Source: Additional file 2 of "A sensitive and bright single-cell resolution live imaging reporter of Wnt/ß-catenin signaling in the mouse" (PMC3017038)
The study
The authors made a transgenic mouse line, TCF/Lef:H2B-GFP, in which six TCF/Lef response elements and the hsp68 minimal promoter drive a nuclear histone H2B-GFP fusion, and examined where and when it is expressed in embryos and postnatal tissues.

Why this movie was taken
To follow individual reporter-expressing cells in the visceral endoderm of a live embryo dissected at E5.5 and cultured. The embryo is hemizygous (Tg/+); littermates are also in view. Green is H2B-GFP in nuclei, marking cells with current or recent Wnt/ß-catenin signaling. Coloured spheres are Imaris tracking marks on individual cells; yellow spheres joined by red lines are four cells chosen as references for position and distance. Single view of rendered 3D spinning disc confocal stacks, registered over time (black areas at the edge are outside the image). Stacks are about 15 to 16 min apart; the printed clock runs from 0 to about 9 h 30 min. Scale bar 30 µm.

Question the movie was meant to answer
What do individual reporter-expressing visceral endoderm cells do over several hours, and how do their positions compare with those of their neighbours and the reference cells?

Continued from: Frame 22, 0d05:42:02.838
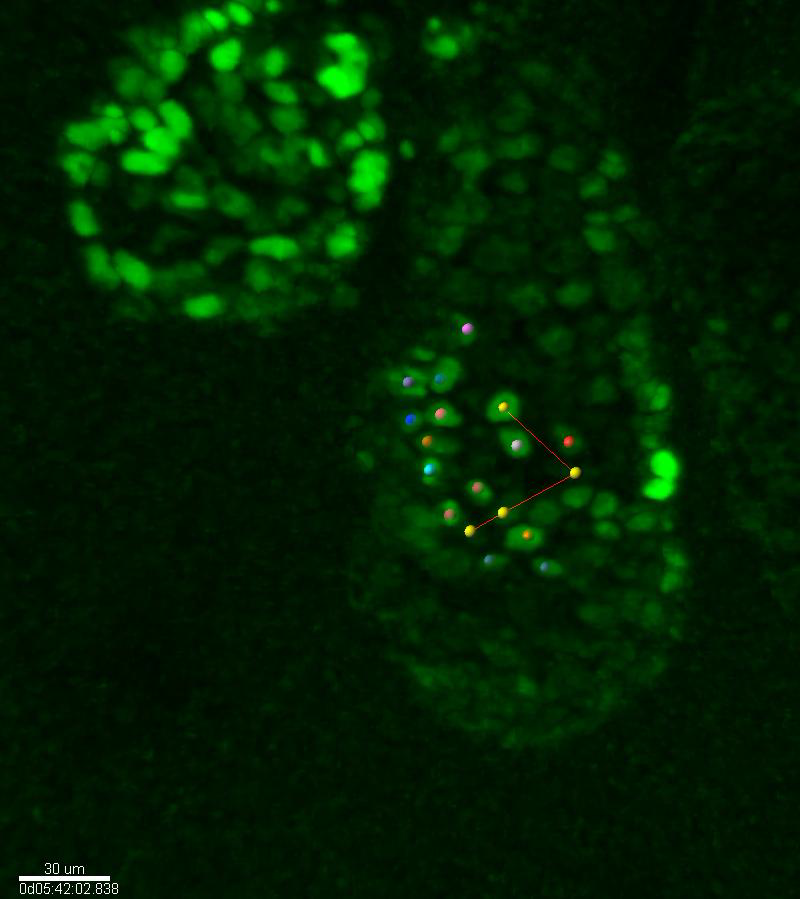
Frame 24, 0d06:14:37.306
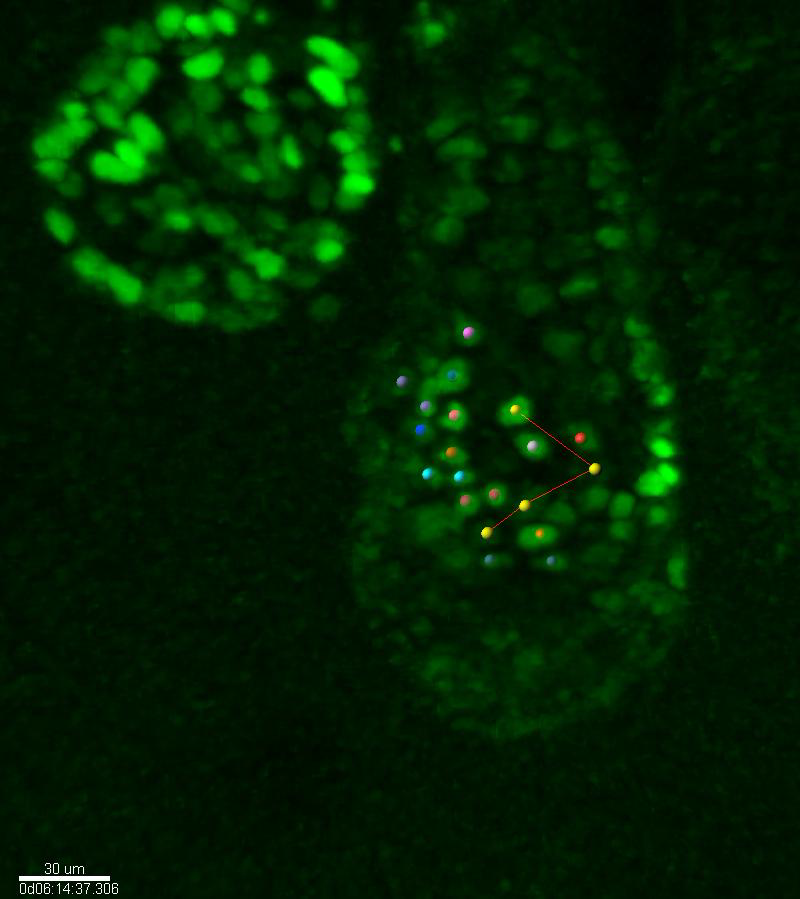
Visceral endoderm cells are dividing in quick succession, and their daughters stay in the sheet. The outer proximal cell suspected of dividing now has two marked daughters, about 10 then 11 µm apart, supporting the anaphase reading. By 5 h 58 min another cell, further distal in the same outer column, is also replaced by two marks about 10 µm apart; its nucleus had narrowed to a bright long-axis bar a stack earlier, and the daughters part across that bar, as from a metaphase plate.

One cell of the bright flank pair has probably divided too. Its nucleus shows a dark-centred ring at 5 h 58 min, which fits prometaphase chromosomes. By 6 h 14 min two smaller bright nuclei about 8 µm apart replace it, beside its undivided partner. The dimmer neighbour just proximal stays separately visible, so that cell did not simply rise into view. Strong label in all three fits inherited H2B-GFP rather than new Wnt activation.

The daughters beside the third reference cell re-approach, from 13 to 11 to 10 µm, so their earlier separation was not sustained. The mid-patch shifts about 4-7 µm toward the bright flank while its proximal and distal edges barely move; rolling, with some shear between cells, could explain this.

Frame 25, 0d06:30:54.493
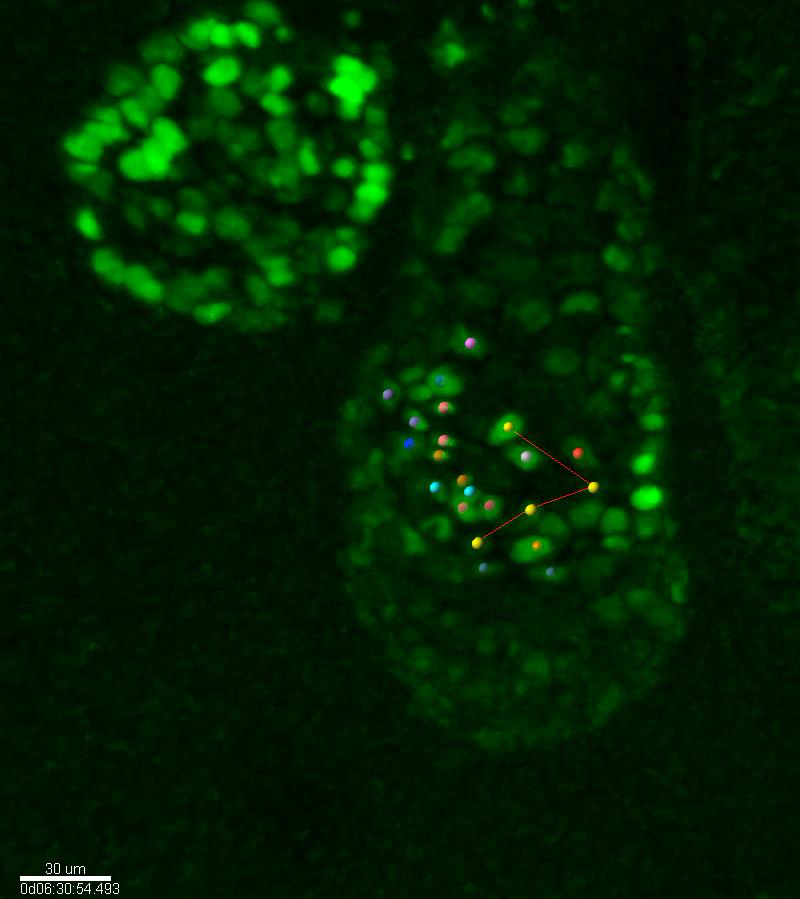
Two more visceral endoderm cells in the outer, proximal part of the patch have probably divided. Each single mark is now a pair about 11 µm apart, one aligned with the embryo's long axis and the other oblique to it. In the first pair, a larger nucleus gives way to two small labelled ones, supporting division over relabelling. Six tracked cells have now apparently divided, five since about 5 h 09 min. This clustering among neighbours could reflect shared ancestry or local growth cues, but Wnt dependence cannot be inferred.

The new daughters stay in the sheet, and one settles within about 4 µm of an earlier daughter from another cell, so proliferation brings different families into contact. The third reference cell swings away from the fourth (15 to 21 µm) and toward the second (26 to 22 µm), consistent with repacking, though tilt may contribute.

Only two strongly labelled flank nuclei are clear, about 11-12 µm apart. The proximal one is small, as a new daughter would be, and the broader one may be the undivided partner overlying the second daughter; that fits the suspected flank division but does not prove it.

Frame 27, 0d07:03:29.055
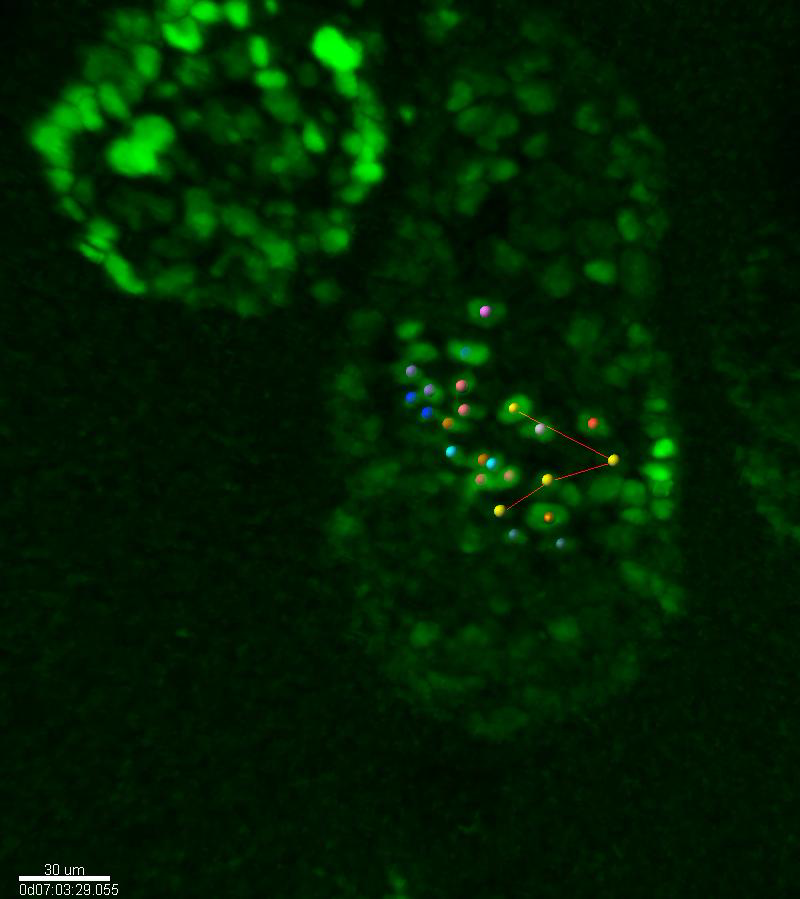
A seventh tracked visceral endoderm cell has probably divided, again in the outer proximal column. Its single mark persists at 6 h 47 min and becomes two marks about 7-8 µm apart by 7 h 03 min. Division is not confined to this embryo: in the outer layer of the brighter littermate, one nucleus is replaced by two small ones, then its neighbour appears as thin parallel bars resembling anaphase. Strong label on both products fits shared chromatin.

Daughters do not follow one rule. One recent pair parts steadily, from about 11 to 14 to 17 µm, with one member staying beside another family's daughter. Another pair closes from 11 to 8 µm, and the oldest presumed sisters re-approach from 22 to 16 µm, so their long separation was not permanent dispersal.

The outer column moves about 5 µm closer to the first reference cell, either by packing or by rolling of the curved embryo; most of the proximal shift is shared drift. On the bright flank, the distal signal shows two lobes beside a separate proximal nucleus at 6 h 47 min, which supports three bright cells after a division; at 7 h 03 min two are clear, about 8 µm apart, with a dimmer one just distal.

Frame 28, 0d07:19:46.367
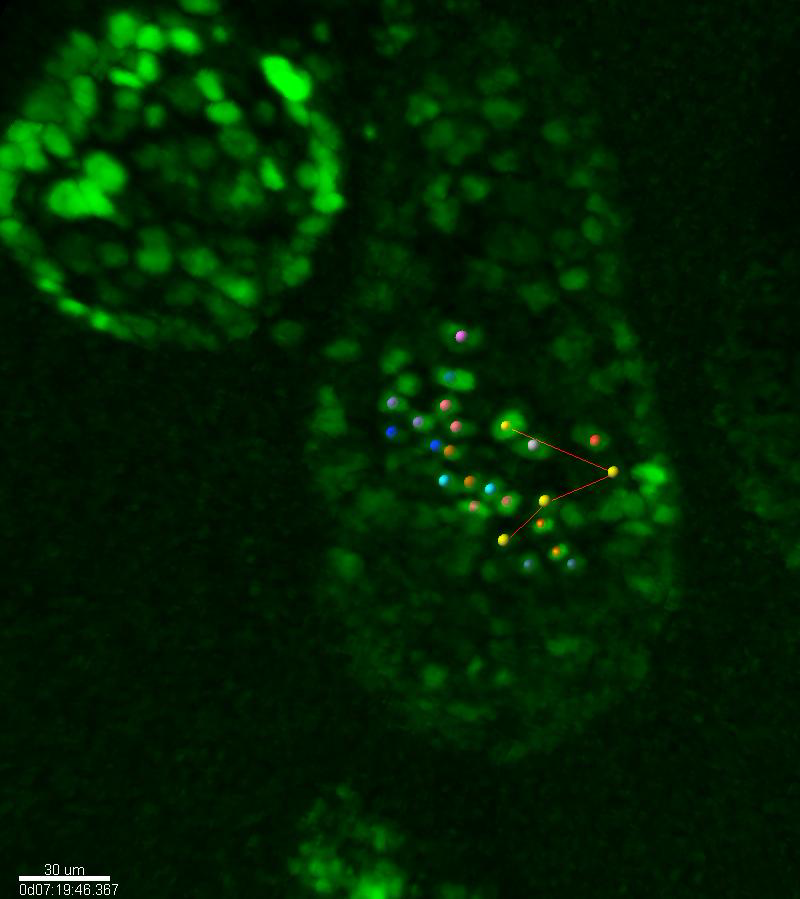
An eighth tracked visceral endoderm cell has divided, between the third reference cell and the oldest presumed sisters. Its single large, round nucleus becomes two small, compact, labelled ones about 10-11 µm apart, oriented nearer the long axis than across it. Division therefore extends into the distal part of the patch, and both daughters keep H2B-GFP and stay in the sheet.

The newest outer-column daughters separate fastest, from about 7 to 15 µm in one interval, while the earlier widening pair re-approaches from 17 to 12 µm. One of this pair now lies between two daughters of another family, so repacking is mixing families locally. Reference links change by less than 2 µm, making general spreading unlikely.

In the brighter littermate, the anaphase-like bars give way to separate compact nuclei along the outer layer, supporting division, though which are the daughters is uncertain. Only one bright flank nucleus stands out now; since both embryos shift, overlap or depth is likelier than lost reporter.

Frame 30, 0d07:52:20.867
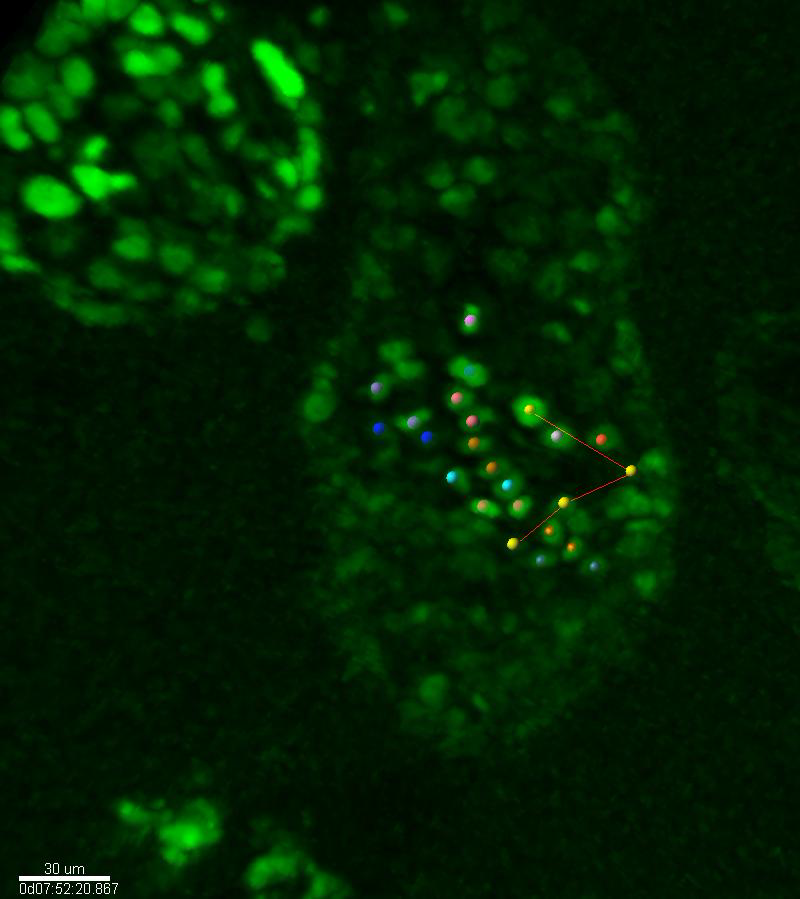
The visceral endoderm patch opens from within: its outer proximal families part from the inner columns, with no new division marked. Daughters of two outer families, about 5 µm apart before, reach about 8 and then 16 µm, so the close contact made after the divisions was temporary. One outer pair also spreads from about 11 to 12 to 17 µm, mostly in the last 16 minutes. The embryo's width hardly changes, so general flattening is unlikely; junction remodelling around newly added cells probably contributes, though rolling of the curved surface could too.

The eighth cell's daughters stay about 8-10 µm apart but swing from near the long axis to a more oblique line, so the division axis does not fix their later arrangement. Only the last reference link clearly lengthens, from about 19 to 22 µm.

The most proximal tracked nucleus is now more compact and brighter, possibly condensing for mitosis; depth could mimic this. The strongly labelled flank nucleus drops to its neighbours' level within 16 minutes, too fast for stable H2B-GFP to decay, so it has probably left the sampled depth.

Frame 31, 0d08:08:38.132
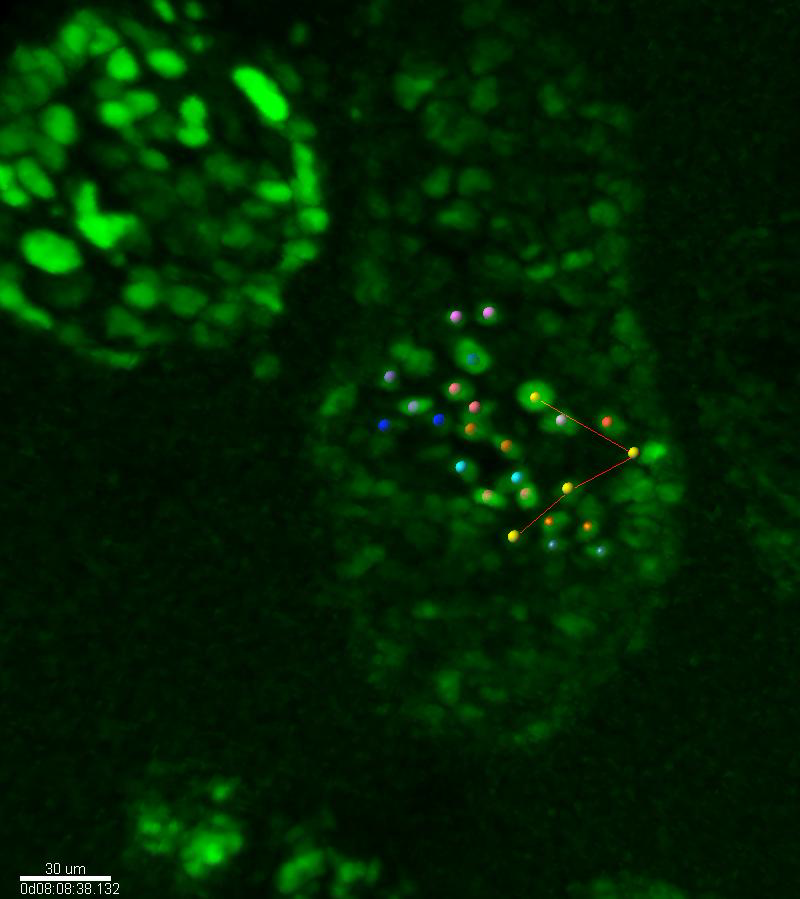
A ninth tracked visceral endoderm cell has divided, confirming that its nucleus was condensing for mitosis a stack ago: the most proximal, bright compact nucleus gives way to two marks about 11 µm apart, lying across the long axis. Only weak label surrounds them, possibly because smaller nuclei are partly hidden by the marks or lie at another depth.

Earlier families keep repacking. The eighth cell's daughters part from about 9 to 13 µm and now lie nearly across the long axis, while one outer pair closes from 17 to 13 µm. Facing daughters of an outer and an inner family re-approach from about 16 to 11 µm, so the recent opening was at least partly reversible.

Most tracked cells shift about 4 µm proximally, while several untracked proximal nuclei stay put or move slightly the other way. Tilt across different depths could explain this as well as tissue packing. A flank nucleus beside the second reference cell brightens, possibly the strongly labelled one returning to the sampled depth.

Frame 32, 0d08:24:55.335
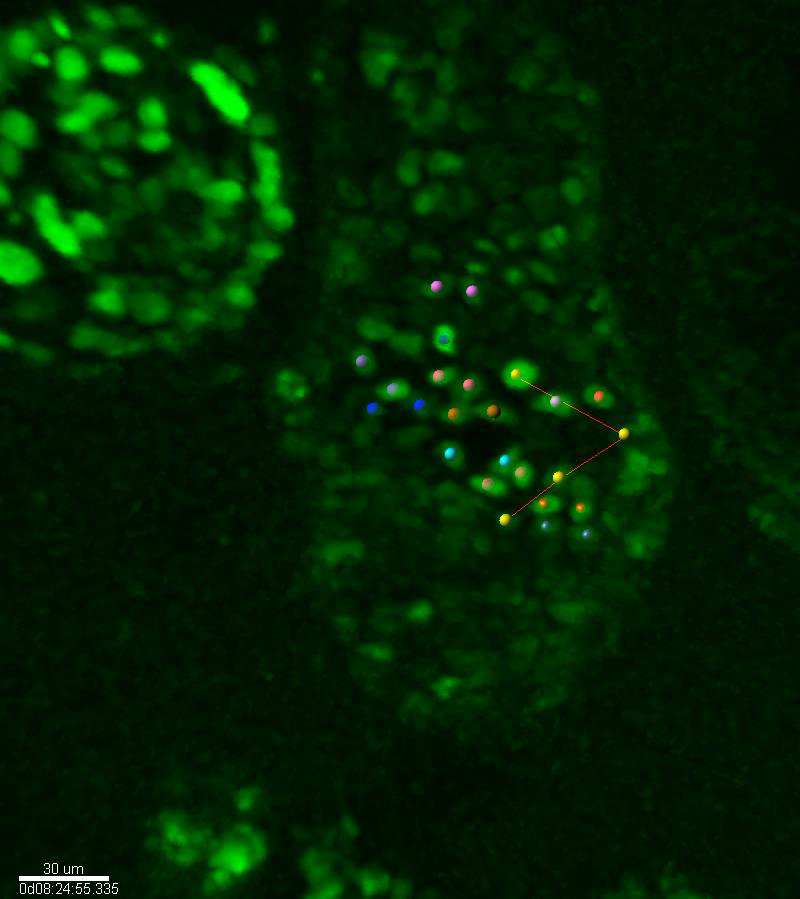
The visceral endoderm marks no new division, and its recent families mostly hold their spacing while repacking. The ninth cell's daughters stay about 11-12 µm apart with faint label around each, modestly supporting division. The eighth cell's pair holds at 13 µm and stays across the long axis, while two other pairs close by 2-3 µm.

The tracked cell just distal to the ninth family may enter mitosis next: its broad, ring-like nucleus is now smaller and brighter, as chromatin condensation would produce, though depth could mimic this. An untracked nucleus on the flank facing the bright littermate looks rounded and clumpy; prophase is possible, but so is a dying cell.

The first reference cell parts from its nearest tracked neighbour (about 11 to 16 µm), consistent with local repacking. Most other movement is shared: proximal nuclei shift farther than distal ones, so the egg cylinder is pivoting. The flank nucleus beside the second reference cell no longer stands out, weakening my suggestion that the strongly labelled cell had returned.

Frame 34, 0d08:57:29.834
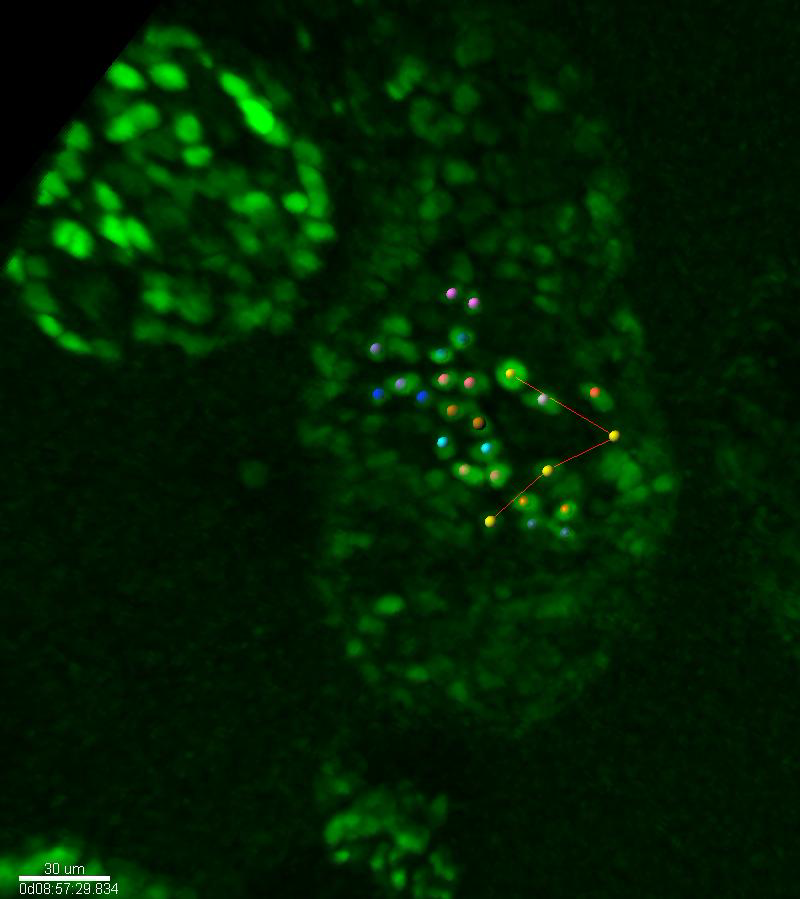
A tenth tracked visceral endoderm cell divides between 8 h 25 and 8 h 41 min, bearing out the suspicion that its small, bright nucleus was condensing for mitosis. Two marks, each over a labelled nucleus, lie obliquely about 10 µm apart and are still within 8-9 µm at 8 h 57 min. Inherited H2B-GFP accounts for both daughters' label without new Wnt signaling.

The ninth cell's daughters draw together, from about 12 to 8 µm, so sisters again approach rather than disperse. The patch narrows from about 86 to 79 µm across the embryo, almost entirely in the last 16 minutes. In that step the whole egg cylinder turns by about 7° in the imaging plane: proximal tracked cells swing one way and distal ones the other. This turn accounts for roughly half of the narrowing; packing, rolling or both could supply the rest. The third and fourth reference cells nevertheless part steadily, from about 23 to 25 µm.

The clumpy flank nucleus is no longer recognisable, leaving mitosis or death undecided. In the littermate, one bright nucleus shows two parallel lobes, possibly anaphase, though overlapping neighbours could look similar.

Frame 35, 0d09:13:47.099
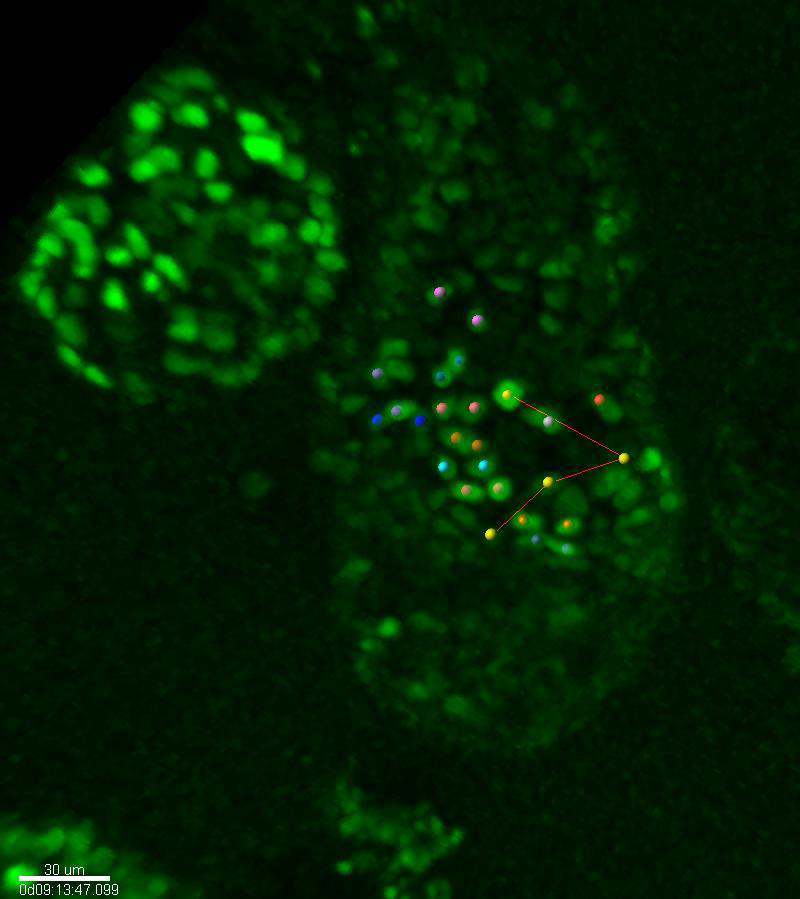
The newest visceral endoderm daughters now behave differently. The ninth cell's pair re-opens from about 8 to 16 µm: one daughter travels with the drifting tissue, while the other stays behind and so ends about 7-8 µm more proximal relative to it. Labelled nuclei are now clearer around both marks, strengthening the case for division, and the recent approach was evidently reversible. The tenth cell's daughters stay about 8 µm apart. No further tracked cell divides.

The suspected anaphase in the bright littermate is supported: its two parallel lobes give way to two separate, compact nuclei about 13 µm apart, both strongly labelled as expected from shared H2B-GFP chromatin.

Most movement is shared drift distally, but most proximal families shift about 6-8 µm and the third and fourth reference cells only about 4 µm. The middle of the patch therefore shortens slightly along the long axis, by packing or by tilt, even though the daughter left behind lengthens the patch as a whole from about 79 to 84 µm. The third-fourth link holds near 26 µm, so its earlier lengthening has paused. Beside the second reference cell, a strongly labelled flank nucleus stands out again, perhaps one of the bright flank cells back in the sampled depth.

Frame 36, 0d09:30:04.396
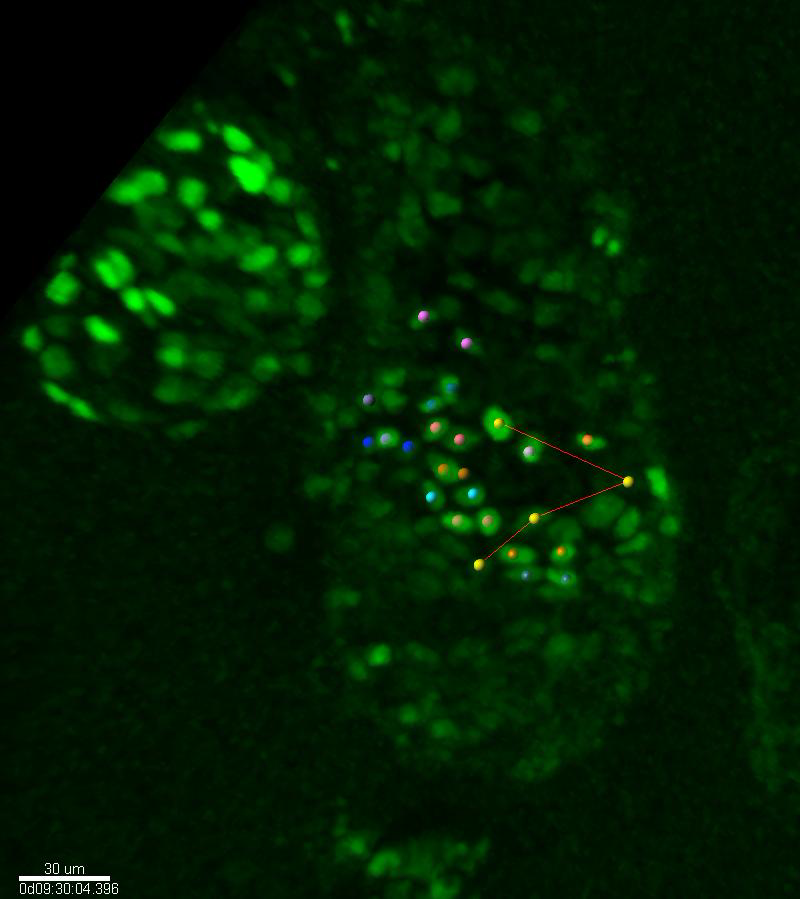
The visceral endoderm ends the movie as one sheet, still repacking, with no new tracked division. The ninth and tenth families nearly hold, at about 17 and 8 µm, while the most distal sister pair widens from 10 to 13 µm. The third reference cell parts from the second (about 26 to 33 µm) as the mid-patch shifts toward the opposite flank and the second stays at its own. Rolling would give much of this, since edge cells move little in projection. The distal shift of about 7-12 µm is mostly drift, as the littermate shares it.

An untracked proximal flank nucleus gives way to two small bright ones about 6 µm apart, probably another division. A strongly labelled flank nucleus stays clear beside the second reference cell, as expected if depth had hidden it. In the littermate, two already separate nuclei now overlap as parallel lobes, so that shape alone is weak evidence for anaphase.

Over 9.5 hours, ten tracked cells apparently divided; their labelled daughters shifted among neighbours without leaving the patch. Label in most families ends about two- to fourfold brighter than at the start. Inheritance alone would not raise it, so signaling probably continued to drive reporter for part of the movie, although depth could contribute.

